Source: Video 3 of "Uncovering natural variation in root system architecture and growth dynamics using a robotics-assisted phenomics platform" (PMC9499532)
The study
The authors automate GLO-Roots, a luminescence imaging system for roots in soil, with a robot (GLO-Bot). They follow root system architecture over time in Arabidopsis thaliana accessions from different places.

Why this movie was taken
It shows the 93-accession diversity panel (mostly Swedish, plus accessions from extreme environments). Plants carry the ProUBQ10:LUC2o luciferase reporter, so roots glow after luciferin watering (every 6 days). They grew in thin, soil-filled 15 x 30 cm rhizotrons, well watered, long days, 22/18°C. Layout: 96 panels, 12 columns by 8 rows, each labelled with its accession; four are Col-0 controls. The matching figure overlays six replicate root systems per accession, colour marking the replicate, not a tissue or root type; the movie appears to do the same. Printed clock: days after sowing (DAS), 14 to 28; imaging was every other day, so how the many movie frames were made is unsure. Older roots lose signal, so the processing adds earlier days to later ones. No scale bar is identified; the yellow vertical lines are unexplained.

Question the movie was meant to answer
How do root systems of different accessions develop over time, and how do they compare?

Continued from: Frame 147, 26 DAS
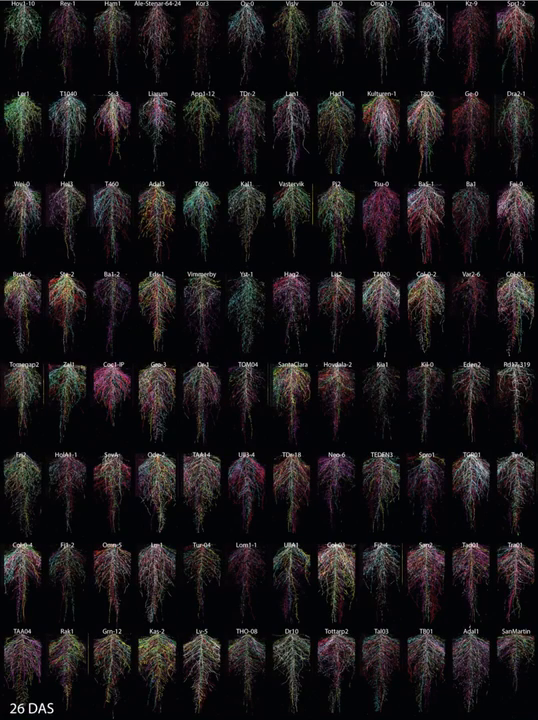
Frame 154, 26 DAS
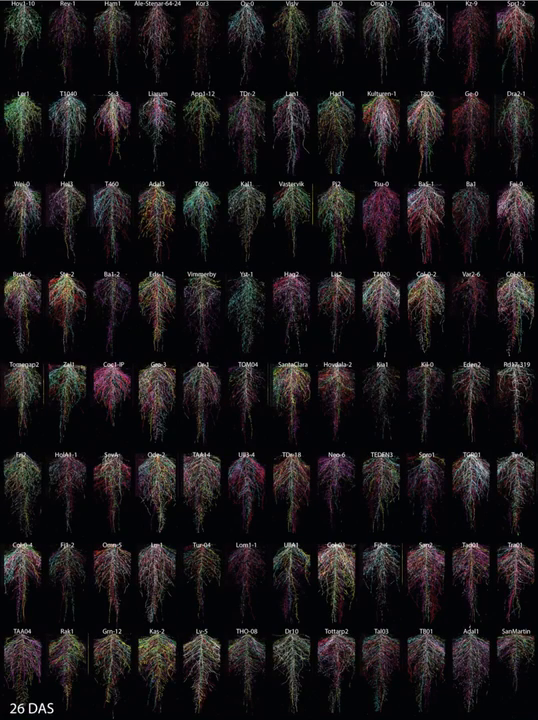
The root systems do not visibly grow over this interval: the deepest roots of T1040, Lan1 and TDr-2 and the laterals of Adal3 and T690 end where they did, with the clock still at 26 DAS. This is probably the same imaging day held on screen, so it says nothing about meristem activity.

The held state does show laterals taking different courses after they leave the axis. Hel3 and Kal1 have rounded crowns whose outer laterals curve downward, whereas many upper laterals of Vastervik run out straighter and obliquely. In Hel3, one flank mostly carries a single replicate's marking, so part of that curvature may belong to one plant; Kal1's crown is more evenly shared. Accessions may differ in how soon gravity overcomes the anti-gravitropic offset, although the rhizotron side may help bend the widest roots. In other work, LAZY1-like proteins set branch angle by directing auxin flow (PMC6941992), and variation in the cytokinin-degrading enzyme CKX2 contributes to differences in lateral angle among accessions (PMC6684572). Whether such variants act here is a guess, since this reporter shows neither hormone.

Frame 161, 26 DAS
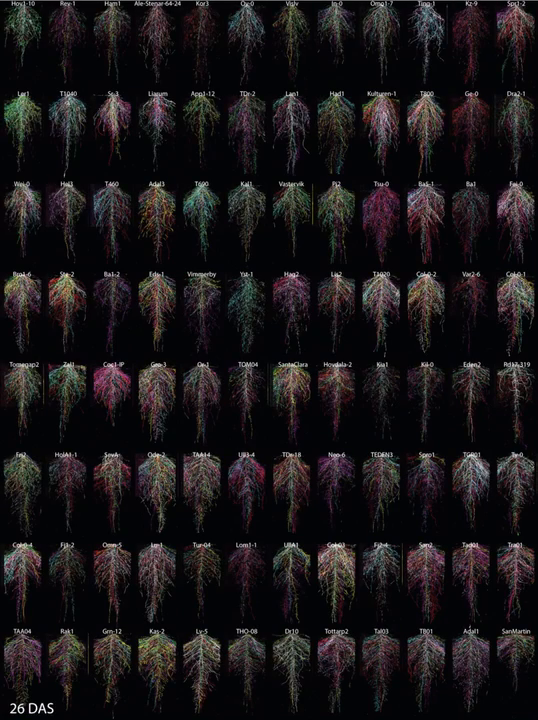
The root systems do not visibly grow over this interval: the deepest roots of T1020, Pi2 and Ba5-1 and the laterals of Ba1 and Lis2 end where they did, with the clock still at 26 DAS. This is probably the same imaging day held on screen, so it does not show that tips have stopped.

The held state does show accessions differing in how far one axis dominates. Ly-5 and Dr10 keep a clear central axis with laterals ranked along both sides, whereas Yst-1 and Tsu-0 form a diffuse network in which no axis stands out. In other work, damage to or arrest of the primary meristem lets laterals elongate and take over, which could produce such a network. Weak luciferase signal in older axes, or siblings whose axes do not line up, could also hide the primary, so loss of primary dominance here is only a guess.

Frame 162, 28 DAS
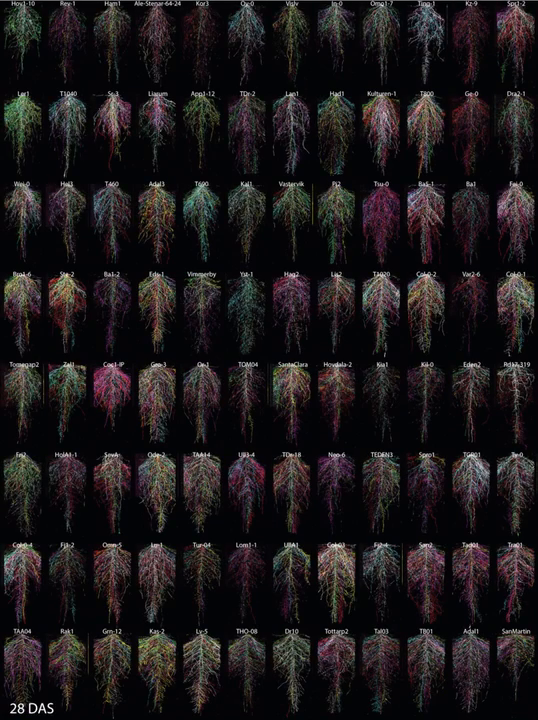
The root systems end the series still growing, now mainly through laterals low on the axis. In Lø-1, Ode-2, Gro-3 and Col-03 the lower branches lengthen and thicken, while the deepest tips advance little; about nine in ten accessions now end at nearly the same depth, consistent with the rhizotron bottom. Lateral meristems are probably still dividing where primary tips have run out of room. Slower systems such as Neo-6, Spro1 and SanMartin still push their lowest roots down, so primary tips have not stopped everywhere. The lower half gains about as much root as it did at the 26 DAS step. Because this gain comes two days after that step, when fresh luciferin is not expected, detection alone is a weaker explanation for the earlier burst, although summing days also adds signal.

UllA1's outer lateral thickens along its flank but hardly lengthens. One deep root of TOM04 now bears short side roots, yet the system remains the least spread of all the panels, so its form has persisted across the series even though its uppermost laterals approach the sides. Coc1-IP remains crown-heavy and Var2-6 sparse. With vigorous accessions apparently confined, earlier days probably compare growth rates more fairly than this endpoint.

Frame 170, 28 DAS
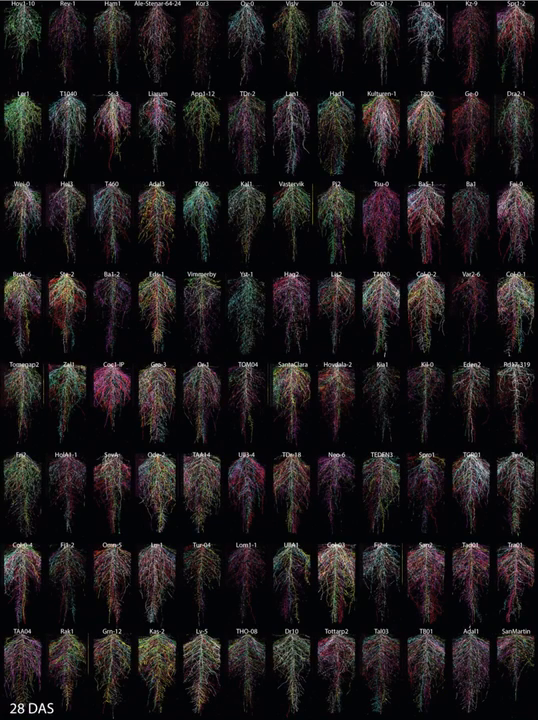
The root systems do not visibly grow over this interval: the deepest roots of Ode-2 and Gro-3 and the outer laterals of UllA1 end where they did, with the clock still at 28 DAS. This is probably the last imaging day held on screen, so it does not show that growth has ended.

The held state does offer a yardstick in the four Col-0 panels. All form broad crowns over long lower axes, but Col-03 is much denser at depth than Col0-4. Late low branching thus varies within one genotype, probably with germination time, soil or luciferin supply, so by itself it is weak evidence of an accession difference. TOM04's narrowness and the shallowness of Coc1-IP and SanMartin fall outside that range, making them better candidates for inherited form. The deep side roots I noted in TOM04 mostly carry one replicate's marking, so they may belong to a single plant.

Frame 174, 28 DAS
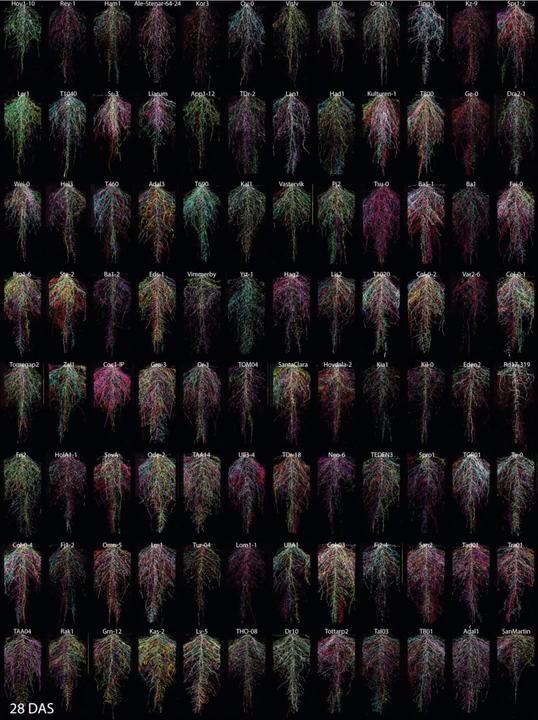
The root systems do not visibly grow over this interval: the deepest roots of T1020, Eden2 and Kil-0 and the outer laterals of Col-0-2 and Var2-6 end where they did, with the clock still at 28 DAS. This is probably the last imaging day still on screen, so it gives no sign that meristems have stopped.

The held state does show that some accessions are faint from crown to lowest root. Kia1 and Kor3 are dim throughout, whereas TGR01 is bright across its crown. Patchy luciferin would more likely dim parts of a plant, so weak reporter expression is a plausible cause. Each accession presumably carries its own transgene insertion, and in other work insertion site and silencing alter expression. Thinner roots remain possible. Var2-6 shows mainly one or two replicates' markings, so the sparseness I described may reflect few detected plants rather than few branches per plant.

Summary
Each Arabidopsis root system is built by a gravity-following primary root. Behind its tip, pericycle cells found laterals, whose angle balances gravity sensing against an auxin-dependent offset. ProUBQ10-driven luciferase reports living, luciferin-supplied root.

At 14 DAS, plants had a steep axis and short upper laterals. From 14 to 20 DAS, axes deepened and laterals lengthened into broad, often domed crowns, about half of which already spanned the panel by 20 DAS. From 20 to 22 DAS, the deepest detected roots advanced roughly 4 cm on average. By 24 DAS about 40% of accessions, and by 28 DAS about 90%, ended at one shared depth, probably the rhizotron bottom, while slower systems kept descending. Low branching spread down the axes from 22 DAS and was strongest at 26 and 28 DAS, as in Ode-2, Lø-1 and Gro-3.

Signal changes only when the printed day changes, so each imaging day was held on screen. Roots also deepened between likely luciferin dates, so fresh substrate alone does not explain the deepening, although the step to 20 DAS was about twice the one before. Summed days show soil explored, including roots no longer active.

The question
The movie answers this partly. Development is clear: accessions share a sequence of deepening, crown broadening and later low branching. They differ in timing and form. TOM04 stays narrow, Coc1-IP and SanMartin stay shallow, Ode-2 and Lø-1 are early and deep, and Kil-0 has a long axis under a sparse crown. Lom1-1's early narrowness was only a stage.

Ranking accessions is less secure. Overlaid replicates, brightness differences and variation among Col-0 panels blur small contrasts, and apparent walls cap vigorous systems. In an earlier study with similar rhizotrons, Col-0 met the sides or bottom after about 21–23 days (PMC4589753). Spread is therefore best compared before 20 DAS and depth before about 22 DAS; inheritance needs per-plant measurements.

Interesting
1. TOM04 has nearly the smallest horizontal spread at 14 and 16 DAS and the smallest from 18 to 28 DAS, with short laterals along its axis. It is narrower than dimmer accessions such as Kia1 by the end, so faint signal alone is unlikely. Lateral elongation may be genetically limited, or laterals may be steep. Moderately sure of the form, unsure of the cause. Test: measure lateral length and angle per plant, then map the trait in crosses to Col-0.

2. Low branches typically appear about four days after an axis reaches that depth, but at the greatest depths many accessions branch together at 26 DAS. Systems that had not reached the bottom by 24 DAS gain them in similar proportion, which favours maturation over contact; luciferin timing may exaggerate the shared step. Low to moderate confidence in the cause. Test: use deeper rhizotrons and shift luciferin dates.

3. Outer laterals curve downward in Hel3 and Kal1, but run straighter in Vastervik. Accessions may differ in when gravity overcomes the offset, although walls could bend the widest roots and one replicate supplies much of one Hel3 flank. Low confidence. Test: track single laterals in wider rhizotrons, reorient plants and compare auxin reporters.

